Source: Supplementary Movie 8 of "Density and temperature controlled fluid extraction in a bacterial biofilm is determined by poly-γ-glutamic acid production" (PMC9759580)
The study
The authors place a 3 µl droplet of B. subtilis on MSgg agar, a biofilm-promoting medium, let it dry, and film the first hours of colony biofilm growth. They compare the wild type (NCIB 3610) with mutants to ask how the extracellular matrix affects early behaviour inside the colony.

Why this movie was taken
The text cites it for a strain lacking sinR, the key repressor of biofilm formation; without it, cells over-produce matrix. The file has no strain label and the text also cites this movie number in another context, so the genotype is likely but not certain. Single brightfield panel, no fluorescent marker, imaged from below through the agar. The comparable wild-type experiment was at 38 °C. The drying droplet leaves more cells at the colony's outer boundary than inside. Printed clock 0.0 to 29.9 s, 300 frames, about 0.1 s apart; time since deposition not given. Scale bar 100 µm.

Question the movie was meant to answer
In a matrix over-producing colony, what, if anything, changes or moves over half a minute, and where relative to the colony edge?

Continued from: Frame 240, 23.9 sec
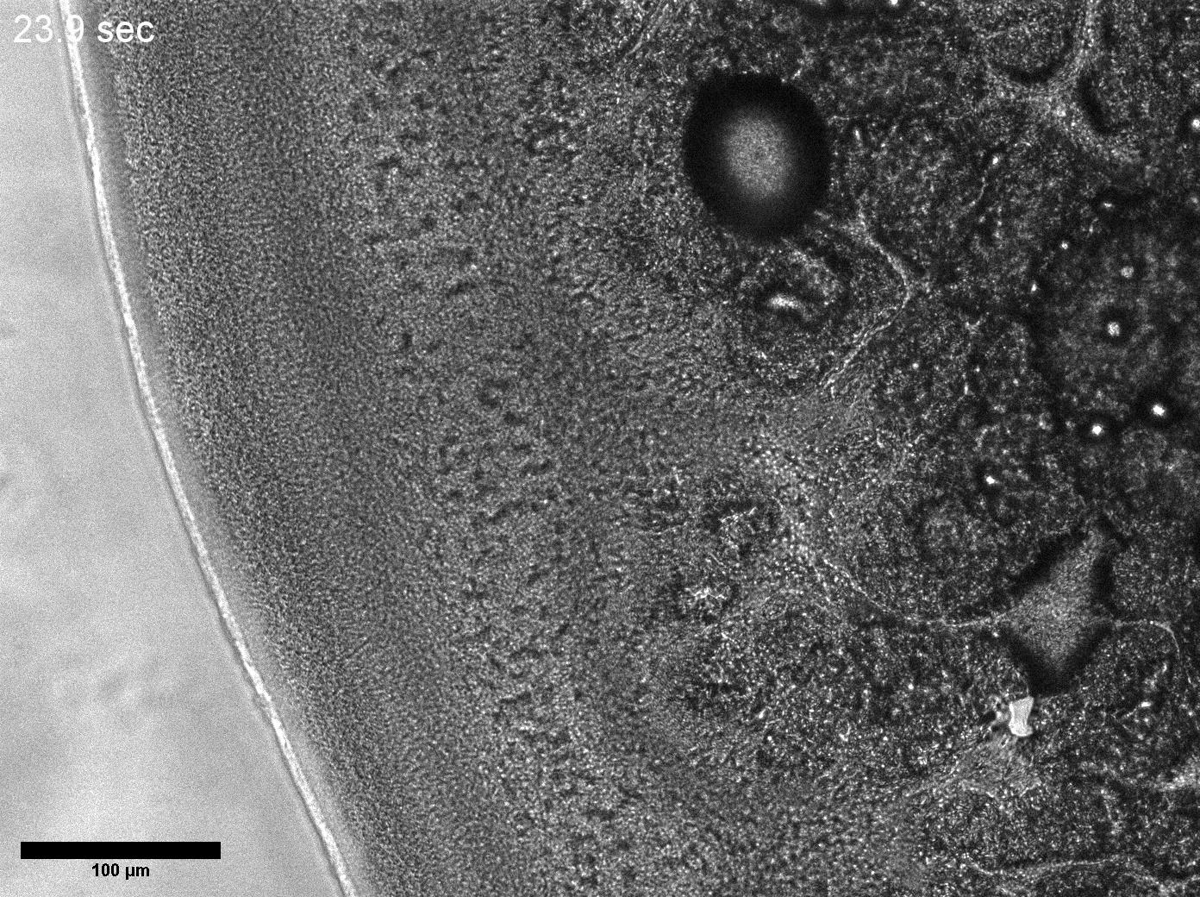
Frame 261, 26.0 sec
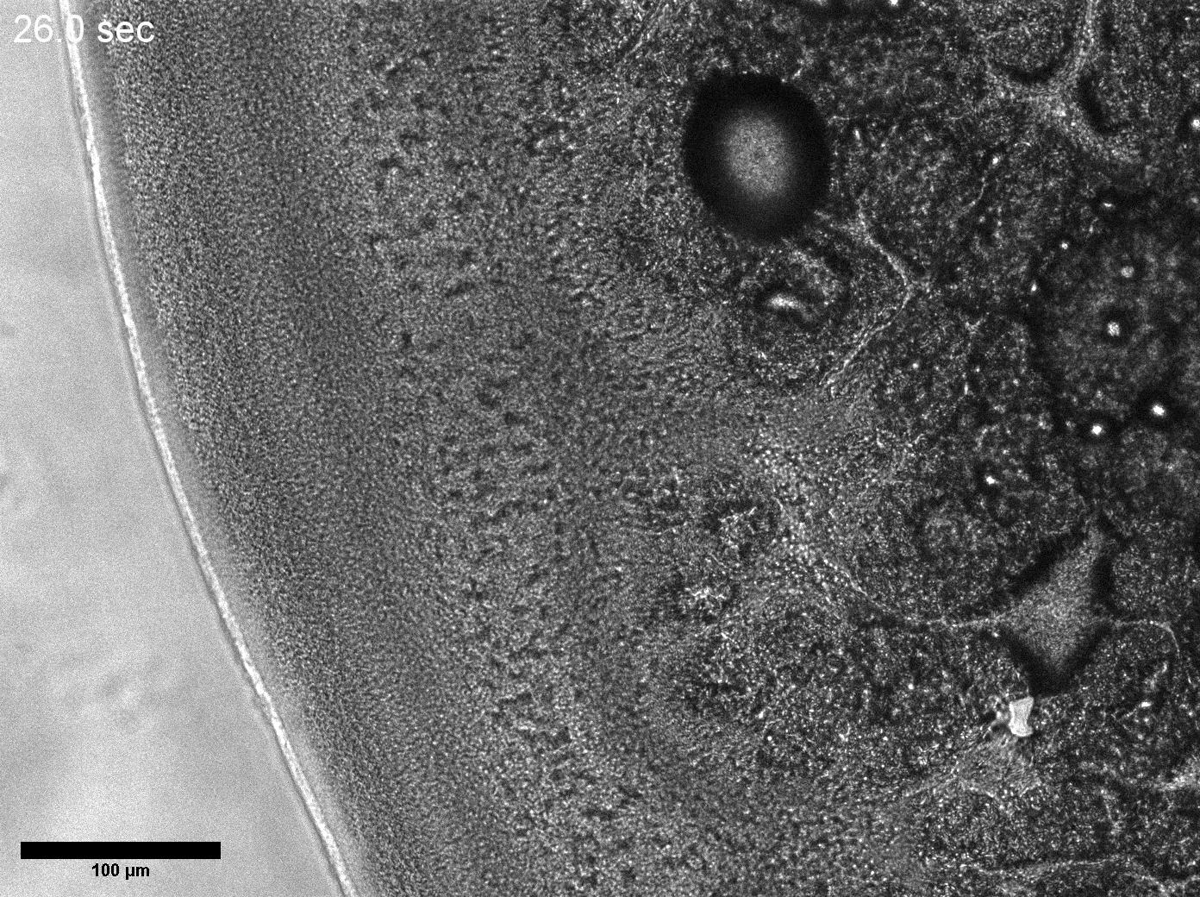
The colony remains in the same state for another 2.1 s. The clumped domains have kept about 95% of their fine pattern for the whole time, so cells there are held to well under a cell length. Matrix binding would do that, but so would dense packing, a lack of active flagella or too little fluid to move in. Without mechanical disturbance or a matrix label these look alike.

The rim is the opposite case. Hardly a tenth of its pattern has survived, and its cells have been carried several µm along the edge. The boundary has advanced about 1 µm, at a nearly constant rate.

The dark belt and the fainter streak show no broadening, tightening or movement, which confirms that the rim's cells turn over within a fixed profile of thickness or packing.

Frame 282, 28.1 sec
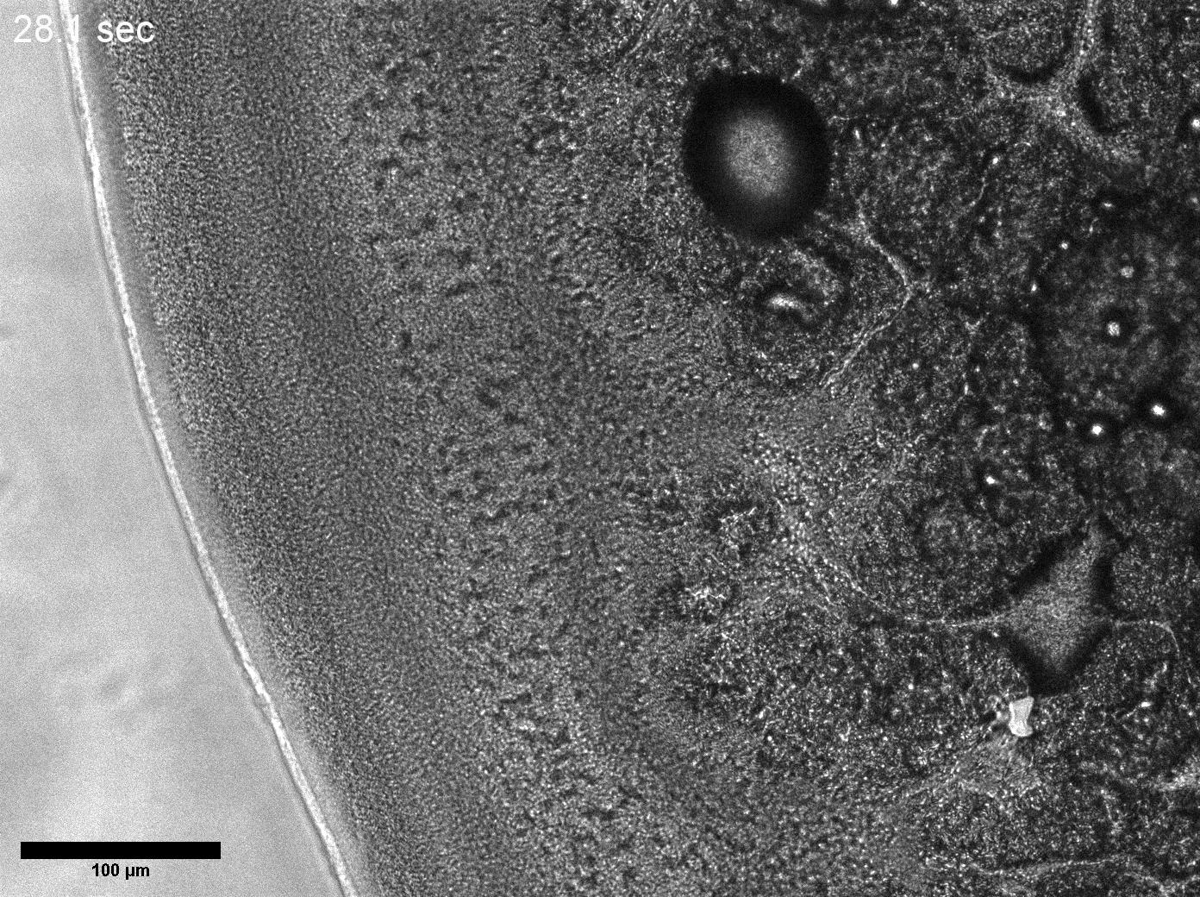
The colony stays in the same state for another 2.1 s, and nothing in it behaves like a wave. The dark streak and the dark belt lie about 40 µm apart, but both have stayed where they were since the start and never merge or split, so they cannot be crests passing through the rim.

Neither do the rim's cells oscillate together. Shared back-and-forth motion along a stretch of edge, repeating about once a second and larger than about 0.05 µm, would stand out from their jostling, and none does. Oscillations faster than a few times a second or smaller than this remain possible.

The rim's activity is therefore best described as three slow processes: cells reshuffling locally over seconds, a drift of 0.15 to 0.2 µm/s along the edge, and an outward creep that has moved the boundary about 1.1 µm.

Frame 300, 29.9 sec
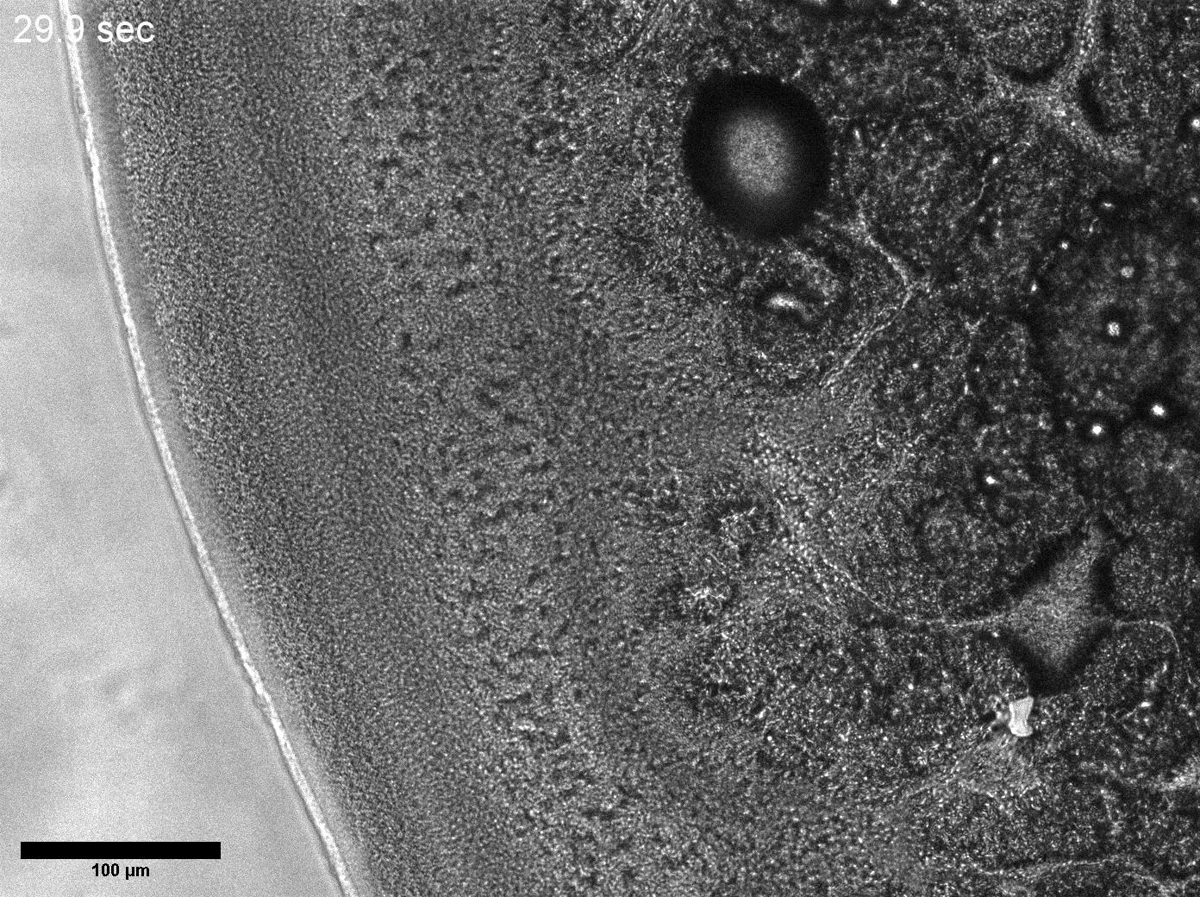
The colony ends the half minute in the state in which it began, but not quite in the same place. Its boundary has advanced about 1.2 µm on average, from about 0.6 µm along the slowest stretch to 2 µm along the fastest. Rim cells 40 to 80 µm inside it have been carried about 5 µm along the edge. The dark patches have crept less than 0.4 µm outward, and the deep domains have hardly moved.

The rim has exchanged nearly all of its cell-scale pattern while its dark belt and streak stayed fixed. Cells in the outer 90 µm or so therefore shift in a loose, viscous layer that grades into a held interior. The pace is too slow for free swimming by most cells. Growth, fluid spreading, thermal jostling and weak flagellar work could all contribute. The movie identifies neither flagella nor matrix, and without a wild-type comparison it cannot assign this behaviour to loss of SinR.

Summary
*Bacillus subtilis* colonies begin as a thin wet layer of rods that can swim or become bound by exopolysaccharide and TasA fibres. If this is the sinR mutant, as is likely, the matrix operons are derepressed, and EpsE from one of them disengages flagella (PMC3000366).

From 0.0 to 29.9 s the colony held one steady state with three slow movements. First, cells in the outer 90 µm or so reshuffled: their grain was almost unchanged after 0.1 s, 70 to 80% alike after 1 s and about a fifth alike after 10 s, with no recovery. Second, rim cells drifted together along the edge, fastest (0.15 to 0.2 µm/s) about 40 to 80 µm inside it. Third, the boundary advanced steadily, by about 1.2 µm on average and 0.6 to 2 µm locally. The dark patches further in crept less than 0.4 µm, and the clumped domains hardly moved. A dark belt about 90 µm inside the edge and a fainter streak near 50 µm stayed fixed.

The reshuffling is too slow for most rim cells to be swimming freely. Growth, fluid spreading, thermal jostling or weak flagellar work could drive these movements, and none of them is directly visible.

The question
The movie answers where and how much. Movement is strongest in the outer 90 µm, tapers through the zone of dark patches (about two thirds of the pattern there survives 10 s) and nearly vanishes in the domains, which keep about 95% of theirs. Seams and an angular pocket between domains are local exceptions, where fine texture also changes slowly. Comparing 0.0 with 29.9 s shows the boundary's advance against a fixed interior.

No wave is visible. The streak and belt do not travel, and a shared oscillation about once a second and larger than about 0.05 µm would have been detected. Smaller or much faster ones remain possible. Without a certain genotype or a wild-type movie on the same timescale, the behaviour cannot be assigned to loss of SinR, nor can a small swimming minority be excluded.

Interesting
The rim creeps along the edge in one sense while the boundary moves outward, and both are stronger in the same half of the visible margin. Confidence is high for the motion, low for the cause. Growth of a 150 µm rim doubling every 30 to 60 minutes would give 0.03 to 0.06 µm/s of outward advance, close to that seen, but not the sideways drift. Tracer beads, together with a flagellin (hag) or motor (motA) deletion in the sinR background, would separate growth, fluid flow and flagellar drive.

The dark patches are held back while cells around them slide past. They could be matrix-bound clumps, agar-adhering cells or thin spots. Their slow creep is clear, their nature is not. Sparse fluorescent cells and a TasA label, with eps and tasA deletions, would distinguish these.

The interior is divided into rounded, still domains joined by bright seams, and cells seem freer in the seams and in one pocket with inward-curving sides. Mobility may therefore follow available fluid as much as matrix. Confidence is moderate for the mobility difference, low for capillary or matrix tension shaping the pocket. Height mapping and laser cutting of a seam would test it.

